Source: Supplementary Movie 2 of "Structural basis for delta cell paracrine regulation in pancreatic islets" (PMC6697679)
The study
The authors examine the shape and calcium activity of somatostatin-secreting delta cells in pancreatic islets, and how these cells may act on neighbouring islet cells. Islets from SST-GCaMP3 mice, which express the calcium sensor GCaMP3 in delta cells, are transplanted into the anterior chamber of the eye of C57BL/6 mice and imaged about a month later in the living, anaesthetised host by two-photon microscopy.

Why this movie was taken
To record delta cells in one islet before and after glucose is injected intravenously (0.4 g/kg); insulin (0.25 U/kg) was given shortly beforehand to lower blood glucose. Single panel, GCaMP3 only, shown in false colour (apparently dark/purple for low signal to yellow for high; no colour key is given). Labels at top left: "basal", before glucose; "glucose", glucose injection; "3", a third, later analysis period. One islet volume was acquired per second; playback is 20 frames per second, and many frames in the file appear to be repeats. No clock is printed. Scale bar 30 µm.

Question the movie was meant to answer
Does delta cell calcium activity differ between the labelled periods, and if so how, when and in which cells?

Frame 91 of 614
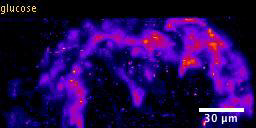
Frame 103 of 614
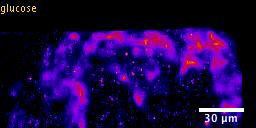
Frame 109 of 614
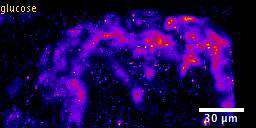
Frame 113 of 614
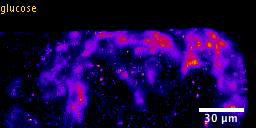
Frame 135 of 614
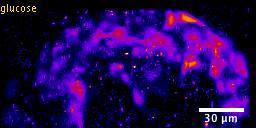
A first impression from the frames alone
Resting GCaMP3 signal dips after the glucose label and recovers later, partly opposite to burst rate. Seen: outside bursts, the opposite flank and much of the mantle look weaker from about 109 to 158 and near 203 than at baseline, and stronger again at 385, 433, 455, 473 and 609. Plain bleaching does not recover. Known: in beta cells, glucose can first lower cytosolic calcium as ATP-driven pumps fill the stores, before voltage-gated entry. Inference: delta cells may show a similar early dip and refill stores that later amplify bursts. Lingering insulin hypoglycaemia, depth drift or display scaling are alternatives.

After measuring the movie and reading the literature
Delta cell resting glow sags, then partly rebounds
In one transplanted islet the resting glow of a calcium sensor faded by about a fifth in nearly every area measured and then partly came back around a glucose injection, but the fading began before the injection and nothing in the recording shows whether calcium, tissue position or something else caused it.

What cannot be tested comes first. There is no calcium-insensitive channel, no z-stack, no saline or insulin-free movie of this islet, and no SERCA block. Brightness is therefore seen; its cause is not.

Seen: delta cells in this islet burst briefly above a steady GCaMP3 glow, and that glow sags and partly returns. At frames 109-134, 62 of 64 interior patches are more than 5% below their starting level and 59 of 64 below late basal; the median is 0.80 of the start. Afterwards 47 of the 62 rise more than 5%, but only 24 regain half the loss and 6 do not rise. The left flank goes 76 -> 57 -> 72 and the cell below the mantle 61 -> 40 -> 57. A resting movie of another islet shows no comparable dip. This is one islet, and patches are not cells.

The timing differs from the first reader's. In 61 of 64 patches the signal already falls before the glucose label, and 47 of 64 are more than 5% down by late basal. Yet 41 of 64 fall more than 5% below the continued basal line, so something further happens near or after the label; the fitted steepening is at frame 80, interval 58-94. Dip depth is unrelated to how much a patch bursts (rho -0.08).

Tissue movement was my leading explanation, and its test was unfavourable. The left flank did shift up to 1.85 pixels against the right and relax, and fine structure changed and returned. But the barely moved right side dips as much as the left, and after frame 91 the median patch correlation with displacement is -0.14, no better than 31% of time-shifted controls. A depth change invisible in the projection remains possible, not shown.

Physiology stays open. Insulin preceded glucose, with two timings stated, so the basal fall may reflect insulin or falling glucose. The closest published result is a beta cell calcium dip on raising glucose from 11 to 25 mM. In the source paper, one of four traces in Fig. 1b, the slow cell, sags in basal and later rises, but Fig. 3a and Supplementary Fig. 1B show no dip after glucose, nor clearly does Fig. 5a.

Verdict: real dimming with partial recovery, mis-timed. Non-calcium signal change about 45%, insulin or low-glucose effect about 25%, store filling about 15%. A delta cell reference fluorophore would decide.

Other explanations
(a) Resting calcium falling under insulin or falling glucose, reversed after glucose: about 25%. For: insulin came 2 min before glucose (Methods, Fig. 1 legend) or 5-6 min before imaging (Results), matching a basal-period onset; regional recovery. Against: insulin raised delta cell oscillation frequency in vitro at 4 mM glucose; Supp. Fig. 1B shows no such dip, though its caption does not mention insulin. A fading insulin-raised level would also fit. 
(b) Glucose-driven store uptake, the reader's idea: about 15%. For: 41 of 64 patches drop below the basal trend after the label; minimum just before bursting; beta cell precedent. Against: onset before the label in 47 of 64; no dip in Fig. 3a soma trace or Supp. Fig. 1B; one islet. 
(c) Plain bleaching alone: about 5%. Against: 47 of 62 dipping patches rise again. 
(d) Display rescaling or background subtraction: about 10%. Against: regions recover differently; one component explains 44% of patch variance. A subtracted offset could exaggerate percentages. 
(e) Top cropping or in-plane jitter: not the cause in interior ROIs (frame-by-frame |r| up to 0.14, excluding the cropped right flank).

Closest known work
Nearest: PMC11952499 (opened): in beta cells, stepping 11 to 25 mM glucose usually gave 'a dip in average Ca2+ levels' before oscillations on a raised baseline. Same: fall, then renewed activity. Differs: beta cells, in vitro, already stimulated, onset tied to glucose. PMC6697679 (source, opened): one slow delta cell in Fig. 1b sags and rises; undiscussed. Left as new: only that most patches of one islet sag and partly return in this movie, with calcium unproven. 
Also opened: PMC12109991 (initial SERCA uptake in beta cells, calcium-induced release in delta cells); PMC6329806 (insulin raises delta oscillation frequency); PMC11599053 (delta GCaMP6f with baseline correction, which would hide slow shifts); PMC5016554 (delta GCaMP3 at fixed 1 mM glucose); PMC8397709 (eye-chamber islets refocused by hand against movement); PMC3855743, PMC11177084 (no delta dip in passages read).

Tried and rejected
Onset only after the label (47 of 64 patches already down). My first verdict of a motion artefact (withdrawn: shift null 0.31, unmoved right side dips equally). My first statement that the basal trend explains most of the dip (withdrawn: 41 of 64 patches fall below it; it holds for the left flank ROI, 60 predicted against 58). ROI sliding off the flank (shift-tolerant ROI still 75 -> 54 -> 72). Single global scaling (44% of variance). Burst count as predictor of dip depth (none). A bright spot under the scale bar as reference (unstable). Frames were not converted to seconds: the mapping is uncertain; no adjacent repeats among the kept alternate frames, skipped frames unseen.

